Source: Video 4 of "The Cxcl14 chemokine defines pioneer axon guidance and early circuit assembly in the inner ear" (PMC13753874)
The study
The authors film the first (pioneer) axons of the statoacoustic ganglion, which serves the inner ear, and nearby lateral line axons in live zebrafish embryos, and test what the chemokine Cxcl14 does.

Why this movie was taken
According to the caption, it is an example of a cxcl14 F0 CRISPR embryo. In the matching figure, sensory neurons and their axons carry neurod1:eGFP. The frames are a single greyscale confocal panel, where bright means labelled cells; which cells these are, and the genotype, cannot be confirmed from the frames. Clock probably h:min:s. Scale bar 20 µm according to the caption.

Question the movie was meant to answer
How do the labelled axons grow over time, in what directions, and what do they meet?

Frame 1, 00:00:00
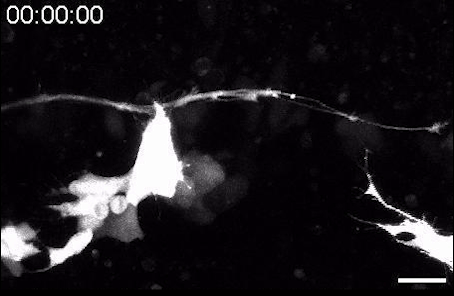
The statoacoustic ganglion wires the inner ear to the brain. In zebrafish its neuroblasts leave the floor of the otic vesicle and come to rest between ear and hindbrain, where they mature and send processes to the hair cells and the hindbrain (PMC4364372). They gather around brightly neurod-expressing pioneer neurons that arise outside the otic placode and are already in place beside the hindbrain (PMC10651105). Posterior lateral line axons enter the hindbrain just behind the ear (PMC1693910). Pioneer axons steer by actin-rich growth cones, and later axons can follow them as a bundle. The experiment asks whether losing the chemokine Cxcl14 disturbs this pathfinding.

If the label is neurod1:eGFP, differentiation is already under way but uneven: strongly labelled neurons pack into a wedge, possibly early pioneers, anterior lateral line neurons or both, beside much dimmer cells, probably newer neuroblasts. The wedge tapers to a tip that meets a long axon tract, probably a longitudinal hindbrain tract, though axons may enter there or merely touch it. Beyond the tip the tract loosens into separate strands, then a thin leading axon ending in a spiky growth cone, so it still appears to be extending. A second bright cluster, possibly the posterior lateral line ganglion, sends a branched process toward the tract without visibly reaching it. Short protrusions fringe the wedge and its neighbours. Two rounded cells could be dividing, dying or simply unattached.

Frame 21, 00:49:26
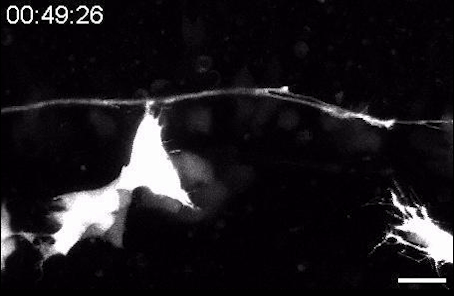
Axons in the tract are extending in sequence, all in the same direction. The foremost growth cone leaves the field by about 16 min, and a second spiky one follows along the same line and reaches the edge by about 41 min. A brighter, thicker front, probably one or more followers, advances steadily by roughly 40 µm, or about 50 µm/h. It stays on the leading axon, as expected if later axons use pioneers as an adhesive substrate. One bright tip has stayed put for the last 25 min, so it may be a paused growth cone.

The second cluster's long process toward the tract shortens early, replaced by fans of short filopodia. This looks like retraction and renewed exploration, though part may have left focus; it still makes no visible contact.

The wedge narrows at the tract and sends out finger-like protrusions, perhaps new axons. Its neighbours draw into a compact, brighter mass, suggesting coalescence, though overlap would also add brightness. The rounded cells merge into this glow, their fate unresolved.

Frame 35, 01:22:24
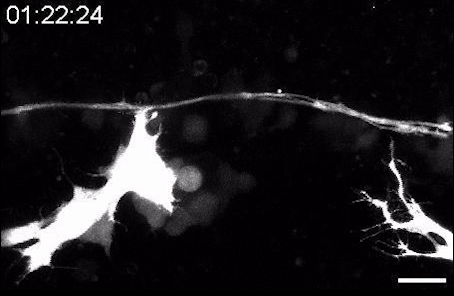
The second cluster reverses its early retraction: it has turned its fan of filopodia into a few committed branches, as happens when one filopodium is stabilised, probably by microtubules entering it. One branch extends toward the tract by roughly 16 µm between about 58 and 74 min, then nearly stalls about 6 µm short, so contact is still not visible. Its neighbours keep probing with filopodia.

Along the tract, the thick front continues at about 50 µm/h and reaches the edge by about 74 min, leaving several parallel strands, as expected of bundling followers. The paused tip sprouts forward filaments, then shrinks to a small remnant while a swelling appears farther along, so it may have resumed.

The compact mass beside the wedge was not final: it stretches into a cord joining labelled cells at the field's edge, and sends out thin protrusions. At the wedge tip, one finger separates but does not clearly enter the tract. A dim neighbour rounds up and brightens, possibly before division.

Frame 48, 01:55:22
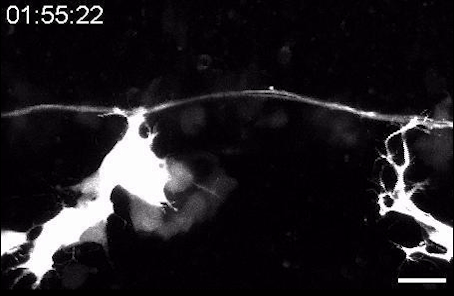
The second cluster's axons appear to reach the tract at last. The stalled branch regrows a spiky growth cone by about 01:31 and meets the tract line by 01:47. A second branch follows, and by 01:55 they converge where filopodia spread along the tract in the pioneers' direction. They may be adhering to the older axons, as followers do elsewhere, though overlap in depth could mimic contact.

Along the tract, another swelling, probably a follower's growth cone, travels about 20 µm between 01:31 and 01:47 while the small remnant stays put. The strands draw closer, consistent with bundling.

At the wedge tip, a spiky process now runs about 12 µm along the tract against the pioneers' direction, a candidate new axon. From the wedge's other end, a bright process reaches over the dim cells by 01:39 and is largely withdrawn by 01:47. A separate, much fainter process then appears farther across the dim cells and by 01:55 runs about 10 µm toward their outer margin; it may be the first neurite of one of them.

The rounded dim neighbour probably did divide: paired round cells appear by 01:31, then flatten. Another rounds up at 01:47, so this population may still be proliferating.

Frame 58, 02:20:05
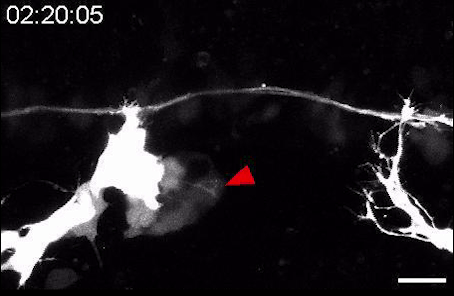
The second cluster's axons now seem to turn and join the tract rather than just touch it. A spiky growth cone advances along the tract in the pioneers' direction by 02:11 and the labelling there thickens. By 02:20 the nearer branch carries a compact tip whose filopodia also probe about 10 µm across the tract, while one process from the cluster thickens and the other stays thin, as expected if one route is being stabilised.

The wedge's backward process shortens by 02:03, leaving radiating filopodia, so it was exploratory. At the wedge-cord junction, another process lengthens from roughly 10 to over 30 µm within 16 min, heading away from the second cluster; it may be a new axon.

The faint process that appeared over the dim cells persists, forked at 02:03 and reaching nearly to their margin. It lies apart from the wedge's withdrawn process, so it probably belongs to a dim cell or another hidden neuron. The authors' arrowhead now marks its end, supporting the caption match. The dim cells may therefore be the young statoacoustic ganglion, with the bright wedge possibly an anterior lateral line ganglion.

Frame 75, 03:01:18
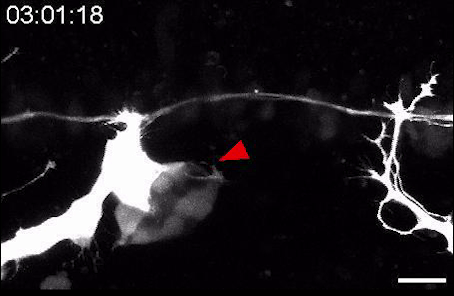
The second cluster's leading axon does not simply join the tract, as I suggested earlier: one branch crosses it. The growth cone pushes past the older axons, mostly between 02:28 and 02:36, then extends more slowly, ending about 20 µm beyond and angled in the pioneers' direction. Either a guidance cue outweighs adhesion to the tract, or the two lie at different depths. Behind it, side branches shorten or merge into a loop and parallel strands, suggesting bundling.

The arrowed process from the dim cells is more robust, with a spiky tip at their margin, but it gains little ground and contacts no axon. It is sampling rather than travelling; this alone cannot be attributed to Cxcl14 loss. The dim cells themselves keep much the same brightness, so there is no sign here of a rise in reporter expression.

The long process from the wedge-cord junction is gone by 02:28. A growth cone then enters from the field's edge at roughly 35 µm/h, so the earlier process may really have been this incoming axon, retracted and regrowing. The cord becomes smoother and more compact.

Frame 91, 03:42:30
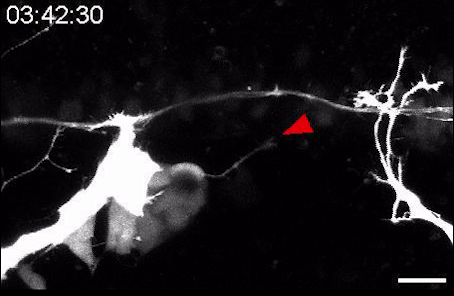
The arrowed neuron switches from sampling to sustained outgrowth, so its earlier stalling was a phase, not a failure to launch. It gains about 13 µm between 03:09 and 03:17, then roughly 45 µm/h, comparable to the tract axons. The axon, now about 35 µm long, leaves the dim cluster from a brighter cap, possibly its cell body. It rises toward the tract and has touched no labelled axon. In the study's films of pioneers with no stated knockdown, the axon instead runs along the ear, roughly parallel to the tract, to meet the posterior lateral line axon. The steeper route here would fit misrouting, but one embryo cannot show the cause.

The second cluster's side branch, which had let go of the tract, rejoins it by about 03:17. One growth cone now spreads along the tract against the pioneers' direction, while another branch probes beyond it. Posterior lateral line axons normally bifurcate soon after entering the hindbrain (PMC1693910), so this may be early branching.

The axon entering from the field's edge forks, and one branch appears to meet the tract by 03:42. A second fine axon crosses the gap between the cord and the dim cells by 03:26 and continues over them.

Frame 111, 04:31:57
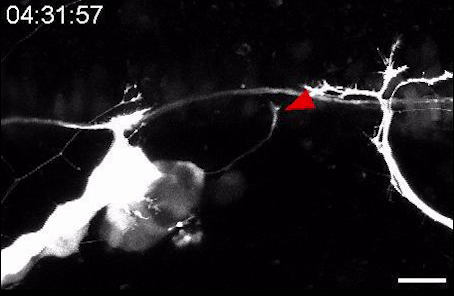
The arrowed neuron's axon slows and turns more directly toward the tract. Its growth cone broadens by about 04:07, and the tip then swings away from the second cluster, gaining only about 13 µm since 03:42 (roughly 15 µm/h) and ending about 6 µm short of the tract. Commissural growth cones in chick spinal cord also enlarge before turning (PMC8248161), so it may be reading a new cue. It still has no visible axon to follow.

The wedge's tip spreads into two opposite arms along the tract, together about 30 µm long, while its neck thins. Sensory axons are probably entering the hindbrain here and bifurcating, as cranial sensory axons do in mouse (PMC3765653).

The second cluster's branching holds up. One arm advances about 20 µm against the pioneers' direction, while the other reaches the field's edge by 04:23 and a third still probes beyond. Both long arms run partly beside the tract, so they may form their own lane. Their parallel stems zip together and most side branches disappear, consistent with consolidation.

The axon entering from the field's edge crosses the tract by 04:23. The axon that came across the gap from the cord travels over the dim cells to their far margin, where round bodies appear, possibly fragments of a dying cell.

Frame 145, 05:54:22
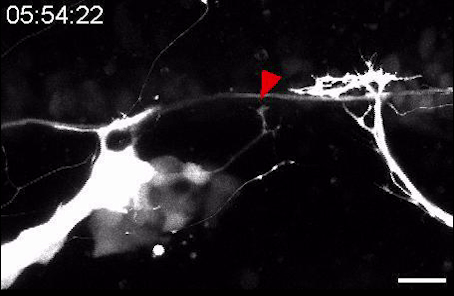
The arrowed neuron's axon reaches the tract but does not hold on. Its tip closes the gap by about 05:13 and appears joined through 05:37, within a few micrometres of the second cluster's backward-growing arm, so it could be touching either. By 05:54 it is again about 5 µm short, with a small twig behind the tip. The contact was probably too weakly adhesive to stabilise, though overlap in depth could have mimicked it. This instability cannot by itself be attributed to Cxcl14 loss.

The process over the dim cells proves to be a second outgrowing axon. From 04:56 it leaves their margin at roughly 40 µm/h. Its shaft traces back beneath or over the cluster and across the gap to the cord, so its cell body probably lies outside the dim cluster. Bright spherical bodies nearby strengthen the reading of a dying cell.

The axon that crossed the tract continues at about 40–50 µm/h, reaching the field's edge by 05:37, so it is not captured either. The wedge's two arms lengthen to almost 40 µm and its neck narrows to a root.

The second cluster's arms are less settled than I suggested. The forward one withdraws from the edge, while the backward one gains little length but gathers parallel, cross-linked strands, perhaps as followers join. A new side branch leaves its stem toward the tract by 05:04 and stops short.

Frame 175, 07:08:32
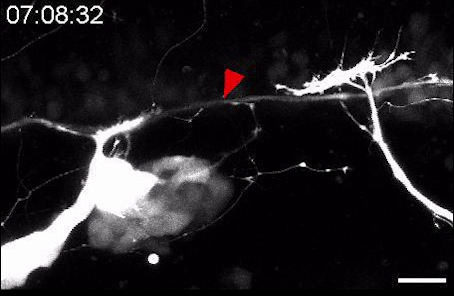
The arrowed neuron's axon regains the tract and this time stays, so the earlier loss of contact was a temporary failure rather than a lasting lack of adhesion. Its tip rejoins by about 06:27, pauses there as a near-vertical process, then between 06:52 and 07:08 turns and runs roughly 10 µm along the tract, toward the wedge and against the pioneers' direction. Such a turn suggests the growth cone has accepted the older axons as a substrate, though overlap in depth remains possible.

The second outgrowing axon advances in a burst, mostly 06:27–06:43 (about 15 µm), then stalls. Behind its tip, a fine process from the dim cluster's margin now meets its shaft, perhaps a follower or a side branch. The dim cells become more compact and evenly bright, suggesting wider reporter expression.

The second cluster's backward arm nearly reaches the arrowed axon by 06:52, then pulls back slightly, while its forward arm swings off the tract, extending long filopodia: still exploring, not bundling.

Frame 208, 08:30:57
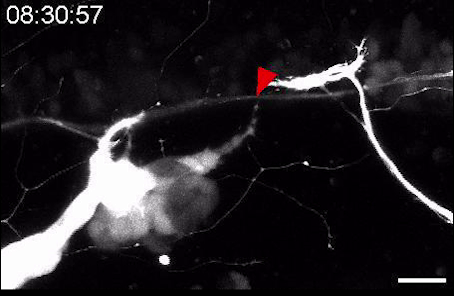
The arrowed neuron loses its run along the tract but keeps a foothold there, so I was wrong to treat last interval's turn as commitment. By 07:25 the turned portion is gone; the remaining upright tip hovers at or just below the tract through 08:30. Meanwhile the proximal axon thickens and a tapered, bright cell stands out from the dim cluster at its base. This is probably the cell body, perhaps being drawn toward its axon, or a follower adding bulk.

The second outgrowing axon appears to reach the second cluster's stem by about 07:41, but its end later fades and the contact does not clearly hold. A twig from it grows to the bend in the arrowed axon and appears joined there by 07:57, the two neurons' first visible meeting, although they may lie at different depths. A branch from its shaft grows away from the tract, fastest early, reaching roughly 45 µm by 08:30. It could be peripheral-like or simply exploratory. Another fine process extends beneath the dim cells.

The second cluster's stems zip into one shaft. Its backward arm compacts without net advance, while the forward arm's fan collapses into one process pointing away from the tract: consolidation and pruning rather than continued elongation.

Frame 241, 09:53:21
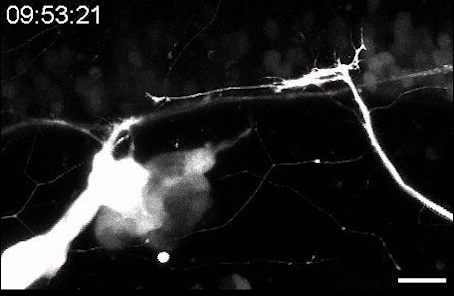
The arrowed neuron appears to lose the foothold I gave it. Its upright portion shortens after 08:39 and is gone by about 09:12, leaving the axon to end at its former bend, about 11 µm short of the tract, though drift out of focus could exaggerate the gap. The second outgrowing axon's twig still ends at that bend. The arrowed neuron's probable cell body rounds up as the axon thins around 08:55, then tapers again, so the cell is probably alive but has failed to stabilise its contact. One embryo cannot pin this on Cxcl14 loss.

The second cluster's backward arm was pausing, not finished. It sends out one axon that gains about 50 µm, with a lull around 08:47–09:12. The axon runs just beside the tract, past the failed contact, and its forked growth cone ends about 10 µm from the wedge's arm on the tract. The compact arm probably supplied this axon, while its remaining filopodia keep probing.

The second outgrowing axon's branch redirects after 08:55 and adds roughly 25 µm away from the tract. The process beneath the dim cells also lengthens, so growth failure is local rather than general.

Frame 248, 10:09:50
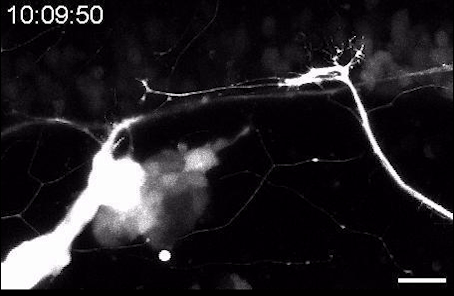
The second cluster's backward axon stops advancing along the tract and its growth cone reorients. By 10:01 the tip turns away from the tract, and by 10:09 one prong reaches about 6 µm that way while a shorter one points toward the wedge's arm, still roughly 10 µm from it. It is probably sampling a new cue rather than stalling. A thin strand now shows separately beside its proximal shaft, possibly a follower.

The forward arm sprouts several branched filopodia within 16 min, so the pruning I described at 08:30 was only one phase of repeated exploration.

The arrowed neuron's tip stays about 11 µm short of the tract, making a brief focus shift less likely as the explanation for its lost foothold. The second outgrowing axon's branch gains only about 4 µm. The movie therefore ends with the arrowed axon joined to neither the tract nor the second cluster's axon, although the second axon's twig still appears to reach it, while the second cluster's axons remain at the tract. In a film from the same study with no stated knockdown, a pioneer reaches the posterior lateral line axon within about four hours. The contrast fits a guidance defect, but one embryo of inferred genotype cannot show that Cxcl14 loss caused it.

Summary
Sensory neurons around the ear wire into the hindbrain by sending out growth cones that explore, adhere and sometimes retract. Here, leading axons extended a longitudinal tract within the first hour, and followers thickened it at about 50 µm/h. The second cluster, possibly the posterior lateral line ganglion, withdrew its first process, regrew and appeared to reach the tract by 01:47. Its axons crossed the tract and spread in both directions by 03:42, and their stems later merged into one shaft. The wedge's own tip spread into two arms along the tract between about 03:30 and 05:13.

The arrowed neuron, probably a statoacoustic pioneer from the dim cells, probed until about 03:09, then grew toward the tract. It appeared joined from about 05:13 to 05:37, lost contact by 05:54, rejoined by 06:27 and briefly turned along the tract around 07:08. It retracted after 08:39 and ended about 11 µm short. Meanwhile the second cluster's backward axon gained about 50 µm (08:30–09:53), passing the failed contact.

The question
Partly. The axons grow by bursts, pauses and retractions. Tract axons extend in one direction along older axons (00:00–01:22). The second cluster's axons meet the tract, cross it and grow both ways beside it (01:55, 03:42, 10:09), as posterior lateral line axons normally bifurcate in the hindbrain (PMC1693910). The arrowed axon grows toward the tract (03:42), appears to turn along it (07:08), then loses it (10:09). In the study's films with no stated knockdown, pioneers instead run along the ear to the posterior lateral line axon; in its other cxcl14 crispant film an axon also rises toward the tract. That fits misrouting after Cxcl14 loss, but two embryos are only examples. A single projected view cannot prove contact, and cell identities and genotype are inferred. Red arrowheads (02:20–08:55) support the match to the caption, but no blue ones appear and the clock gives about 8 min per frame over 10 h, unlike the caption.

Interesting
1. The arrowed axon fails where another succeeds: the second cluster's axon grows past while the arrowed one withdraws (08:30–10:09). It may have reached a tract that offers it little adhesion, having missed its usual partner. The retraction is fairly certain, the cause speculative. Test with single-cell labels, three-dimensional imaging, wild-type siblings and tract ablation before contact.

2. The second cluster's backward arm keeps its own lane beside the tract, although tract axons follow one another. Anterior and posterior lateral line projections are known to run separate but closely apposed (PMC1693910), so this may be that sorting as it begins. Confidence is moderate, since depth is unknown. Test with two-colour ganglion labels, electron microscopy and adhesion-molecule knockdown.

3. Fine, beaded, branching axons spread across the field and beyond the tract (07:08, 10:09). One enters from the field's edge and crosses the tract; the "second outgrowing axon" traces back past the dim cells to the cord (03:26–05:13), so it is probably not a statoacoustic axon of that cluster. Both could be trigeminal axons, which arborise within the head skin by 36 hpf (PMC2805760), passing over other axons in a more superficial plane. The apparent meeting with the arrowed axon's bend (07:57–10:09) would then be overlap. Confidence is moderate. Test with a somatosensory reporter, depth-coded stacks and back-tracing to cell bodies.

